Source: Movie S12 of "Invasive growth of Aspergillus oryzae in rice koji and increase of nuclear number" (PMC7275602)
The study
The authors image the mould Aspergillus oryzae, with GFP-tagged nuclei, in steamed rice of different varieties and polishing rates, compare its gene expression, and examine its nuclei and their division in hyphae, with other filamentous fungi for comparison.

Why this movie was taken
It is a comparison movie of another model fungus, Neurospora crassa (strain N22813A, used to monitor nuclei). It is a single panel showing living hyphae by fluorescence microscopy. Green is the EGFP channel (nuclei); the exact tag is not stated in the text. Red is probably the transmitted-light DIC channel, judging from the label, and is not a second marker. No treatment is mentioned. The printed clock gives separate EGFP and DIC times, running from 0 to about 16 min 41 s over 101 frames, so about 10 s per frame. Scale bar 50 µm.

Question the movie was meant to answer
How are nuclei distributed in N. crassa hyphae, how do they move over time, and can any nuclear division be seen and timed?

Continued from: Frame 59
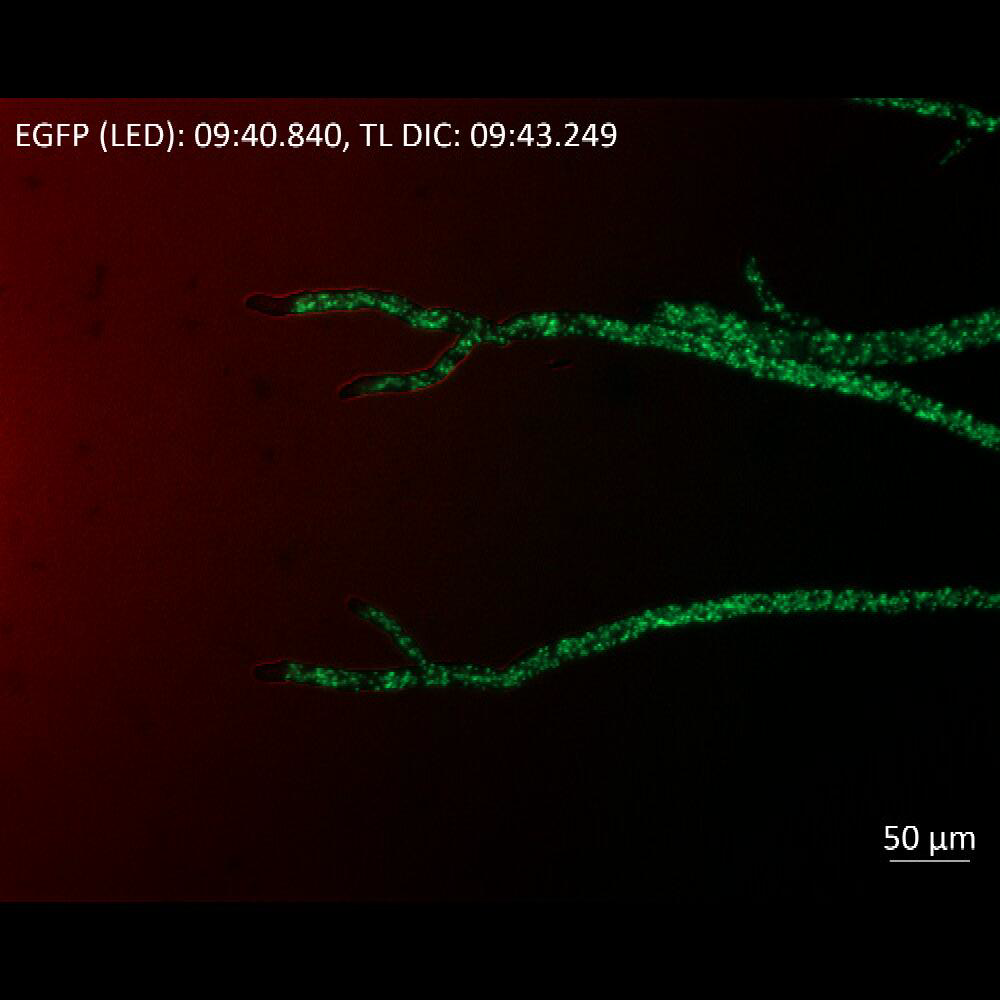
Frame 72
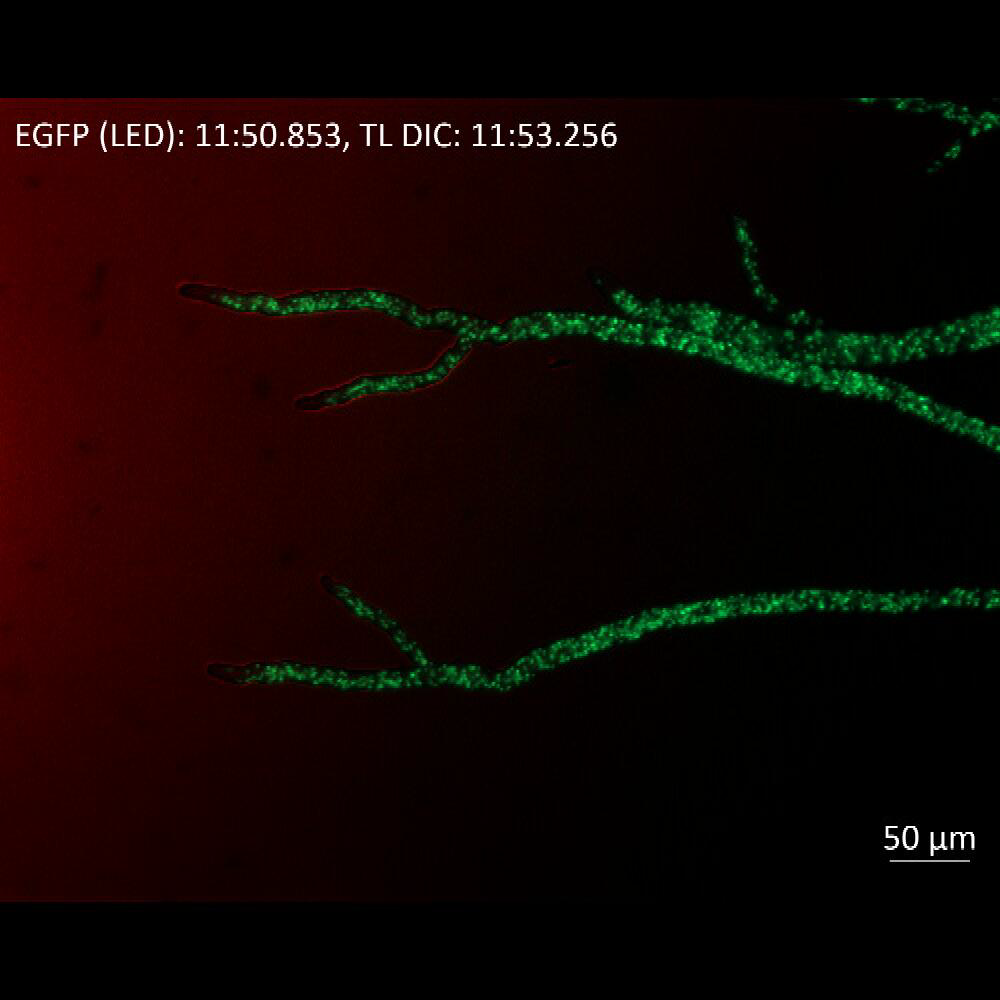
The third hypha has resumed growth at its long-stalled front. A faint DIC outline bulges from the old blunt apex at about 10:00, stands clear of the packed nuclei by 10:30, and by 11:30 to 11:50 EGFP-marked nuclei stream into it, carrying the front about 25 to 30 µm forward. Nuclei far back in the parent, nearly still until now, start moving tipward at 0.1 to 0.2 µm/s as the tip wakes, which suggests that extension draws the column along. The new tube is narrower than its parent and its tip is nucleus-free, so a fresh polarity site probably formed at or near the old apex. The side branch still adds 25 to 30 µm, so any diversion of flow there, as I suggested earlier, was not lasting.

The four tips of the other two hyphae hold their rates: the upper apex gains about 42 µm in 130 s and its branch 28 µm, the lower apex 30 µm and its branch 23 µm. Nuclei have refilled most gaps behind the lower apex, so supply is keeping up with the longer tubes. The upper fork remains sparser. No division is resolved.

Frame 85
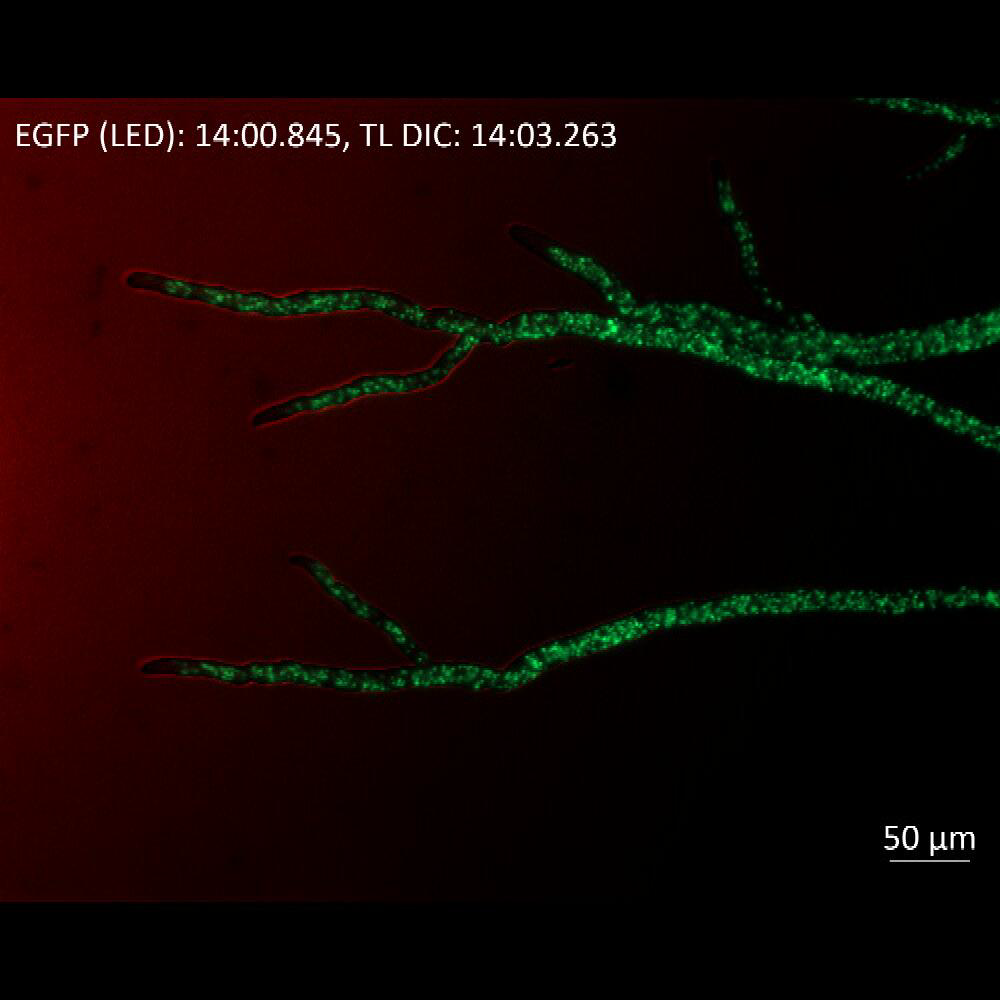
The third hypha's new tube is now the fastest-growing tip in view. Its DIC outline advances about 55 µm in 130 s (0.4 to 0.45 µm/s) and is fairly steady throughout, so the restarted polarity site is fully working. EGFP-marked nuclei stream in behind and gain about 45 to 50 µm, slightly less than the tip, leaving a nucleus-free apex of about 25 µm. The broad, nucleus-packed parent probably supplies this growth, its column now moving at about 0.25 µm/s, and its side branch still adds about 25 µm.

In the lower hypha, the main apex quickens to about 41 µm (0.32 µm/s), while its branch holds at 22 µm. The upper apex keeps its earlier pace until about 13:20 and then brakes sharply, to roughly 0.1 µm/s, so it gains only about 34 µm overall; its branch is unaffected at 29 µm. Something local to that apex, perhaps a disturbed Spitzenkörper, is therefore more likely than a shortage in the whole hypha.

Nuclei thin into patches along these arms, with gaps at the upper fork and the lower branch's base, so my earlier view that supply was keeping up is weakened. Extension probably dilutes nuclei faster than inflow and division replace them. No division is resolved.

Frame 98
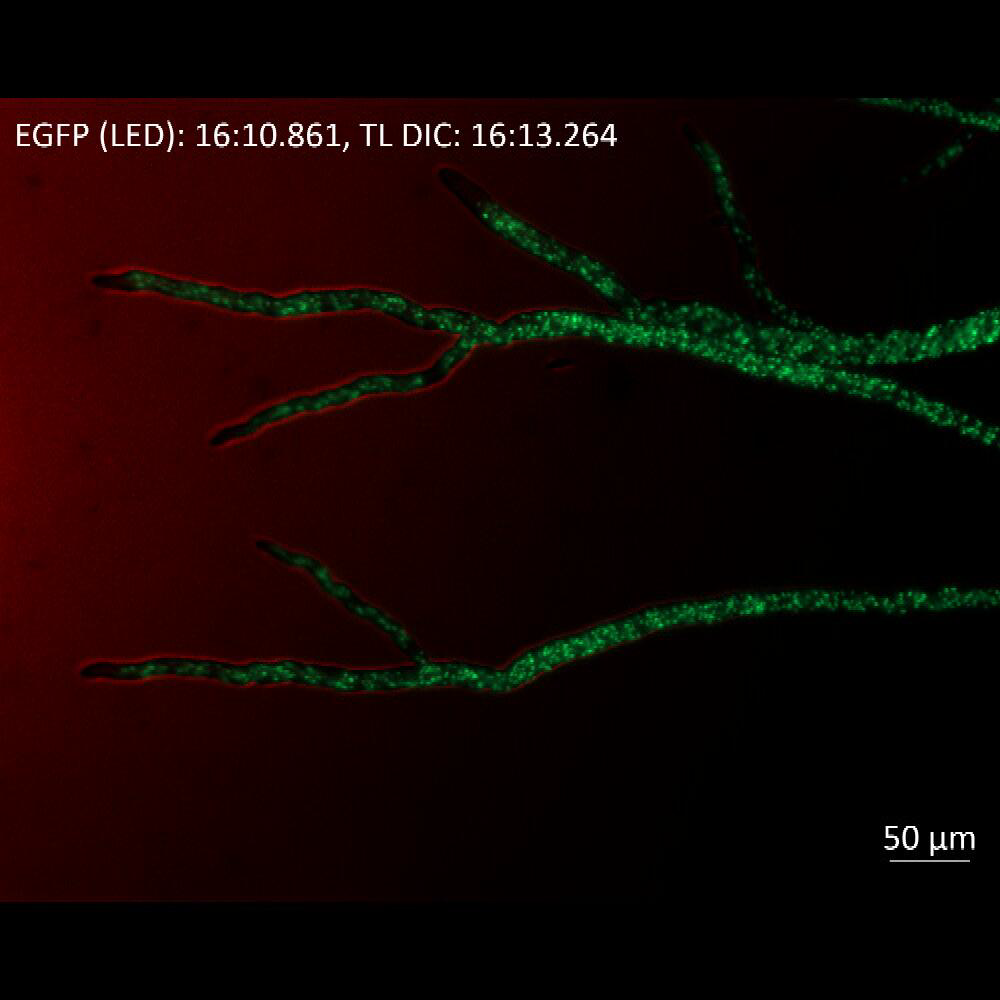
The upper hypha's original apex stalls and then regrows. Between about 13:30 and 15:00 it gains only some 9 µm, turns blunt and slightly swollen, and EGFP-marked nuclei close up to about 12 µm from it. From about 15:10 to 15:30 a narrower tip pushes out of the swollen end and soon returns to about 0.3 µm/s; over the interval the apex adds 22 µm. This repeats the early stall, in one tip alone: its branch keeps its pace at 30 µm, so the fault was probably local, such as a lost and rebuilt Spitzenkörper. The nuclear column behind that apex slows too, to 0.1 to 0.2 µm/s, so flow seems to follow extension.

The third hypha's restarted tube takes the largest share of growth, about 58 µm (0.45 µm/s). Its nuclei gain about 46 µm, so its nucleus-free apex lengthens to roughly 40 µm. Its side branch bears a short spur from about 14:30 that does not lengthen. The lower apex adds 39 µm and its branch 24 µm.

Nuclei have partly refilled the upper fork and the base of the lower branch, so these gaps were mostly uneven delivery, not the lasting dilution I suggested. No division or synchronous wave is resolved, though scattered divisions could be missed in this crowd.

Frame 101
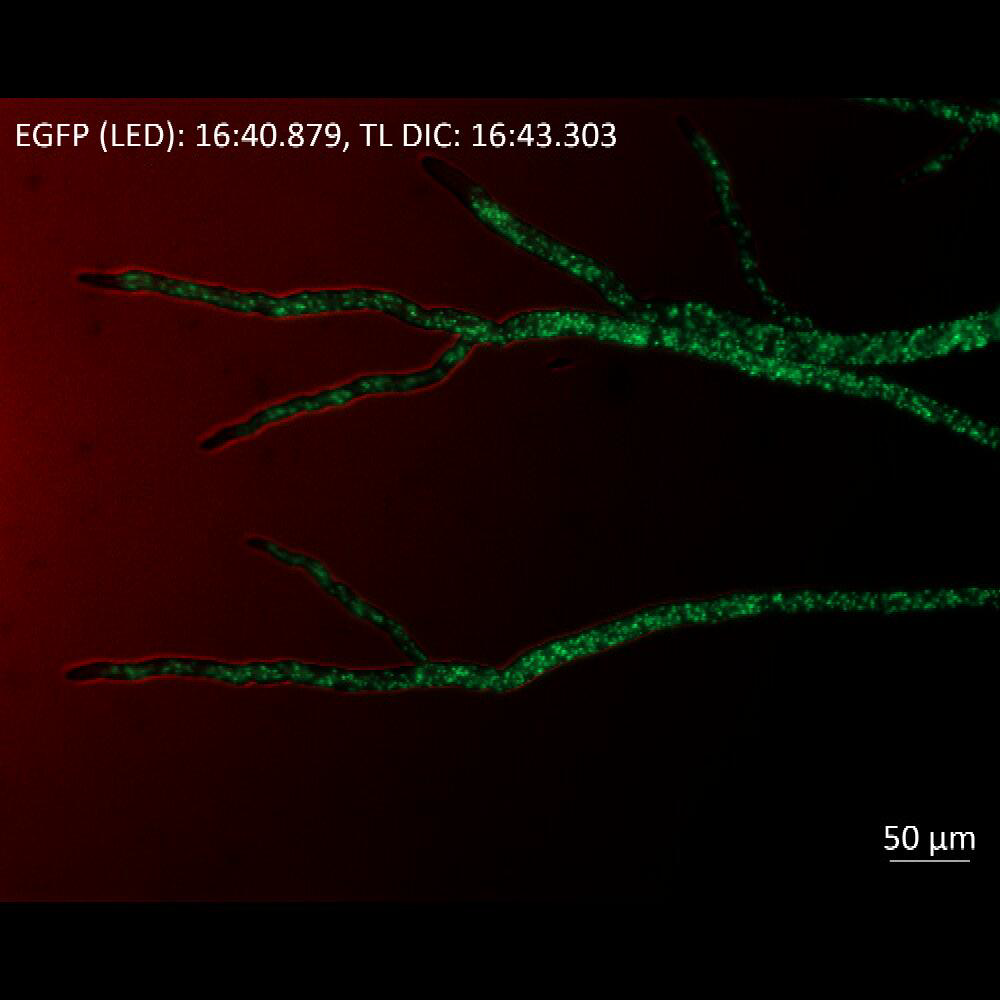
The upper hypha's main apex keeps growing through its new, narrower tip, gaining about 9 to 10 µm in 30 s (0.3 µm/s). Its stall was therefore temporary, and the narrowing it leaves in the tube marks where it happened. The lower apex keeps a similar rate, the restarted tube still leads at about 0.4 µm/s, and the side branches add about 6 µm each. EGFP-marked nuclei follow every tip but stay out of its apex.

Farther back, a narrow nucleus-poor gap stands out across the upper hypha, roughly 365 µm behind its apex, with nuclei packed on the tip side. Nuclei have piled up at this same spot for about three minutes while others flowed past, and the lower hypha has a fixed site of the same kind at a similar distance. Each lies about 160 µm tipward of the older fixed gap, so a second septum in each hypha is a good guess, though no cross-wall is resolved. The dense stretch of the lower hypha, ending about 450 µm back, is different: its rear edge drifts tipward with the flow.

The movie ends with nuclei distributed mainly by forward transport behind growing tips; no division can be identified or timed.

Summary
*Neurospora* hyphae extend only at their tips, while nuclei travel in behind through shared cytoplasm. EGFP-marked nuclei packed each hypha at the start. Three apices were stalled or nearly so for the first 40 s while nuclei crept into their nucleus-free zones. Two resumed by 02:00 on altered headings, leaving fixed kinks, and each ended roughly 265 µm ahead of its start (mean about 0.27 µm/s). The upper hypha budded at about 03:10 to 03:30 and the lower at about 04:10 to 04:30, each 20 to 30 µm behind its tip. In the upper, wall visibly bulged before nuclei entered; both branches became nucleated tubes growing alongside their parents. The third hypha sent out a side branch, then restarted at its stalled front from about 10:00, becoming the fastest tip (0.4 to 0.45 µm/s). The upper apex stalled again from about 13:30 to 15:00 and regrew as a narrower tip. Throughout, the nuclear column moved when its tips grew and slowed when they stalled. Turgor-driven bulk flow probably carries the nuclei, with motors, known from other work (PMC10411585), modifying their positions; the movie does not separate these forces.

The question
The movie answers partly. Distribution is clear: many nuclei fill the tube, except at the apex, where a nucleus-free zone is visible at 00:00, 07:30 and 16:40. New branches acquire nuclei (07:30, 11:50), and nuclei are sparser in the young arms than in the older, broader tubes. Movement is clear for the population: the whole column streams tipward at about the tip rate, roughly 0.2 to 0.45 µm/s in growing hyphae, 0.1 to 0.2 µm/s or less in stalled ones, with no sustained backflow in the two main hyphae. Bright nuclei or clumps can be followed along the tube, but most single nuclei cannot. Division is not answered: none could be identified or timed. No hypha loses its nuclear signal all at once, as hyphae of *Aspergillus nidulans* do in the study's film of synchronous mitosis. A synchronous wave is therefore unlikely in these 17 minutes, but scattered divisions would be hidden.

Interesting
First, tips stalled and restarted. Three apices were stalled together at the start, two hyphae then branched within about a minute of each other, and one apex later stalled alone while its branch grew on. Tips that lose and rebuild a Spitzenkörper slow and can fork (PMC6613077), so that may have happened here; light or mounting could have triggered the shared stall. The timing is well supported, the cause only a guess. Imaging labelled Spitzenkörper vesicles while varying light dose would test it.

Second, nuclear flow follows demand at the tips. In the third hypha, nuclei moved as far as the side branch but hardly beyond it until the front restarted; then the whole column sped up. In the upper hypha the column slowed with its stalled apex. Confidence is good for the link, moderate for cause. Stopping one tip with a laser and measuring flow behind it would test it.

Third, nucleus-poor gaps or pile-ups stayed fixed in both main hyphae, first appearing about 270 to 330 µm behind the tips, with a second site about 160 µm tipward of the first. Septa in *Neurospora* start about 165 µm behind the tip, are spaced about 93 µm apart and take around 12 minutes to finish (PMC4011870), so new septa with open pores fit if they affect nuclei only late in building, though the spacing here is wider. Confidence is moderate. A cell-wall or actin marker would decide.

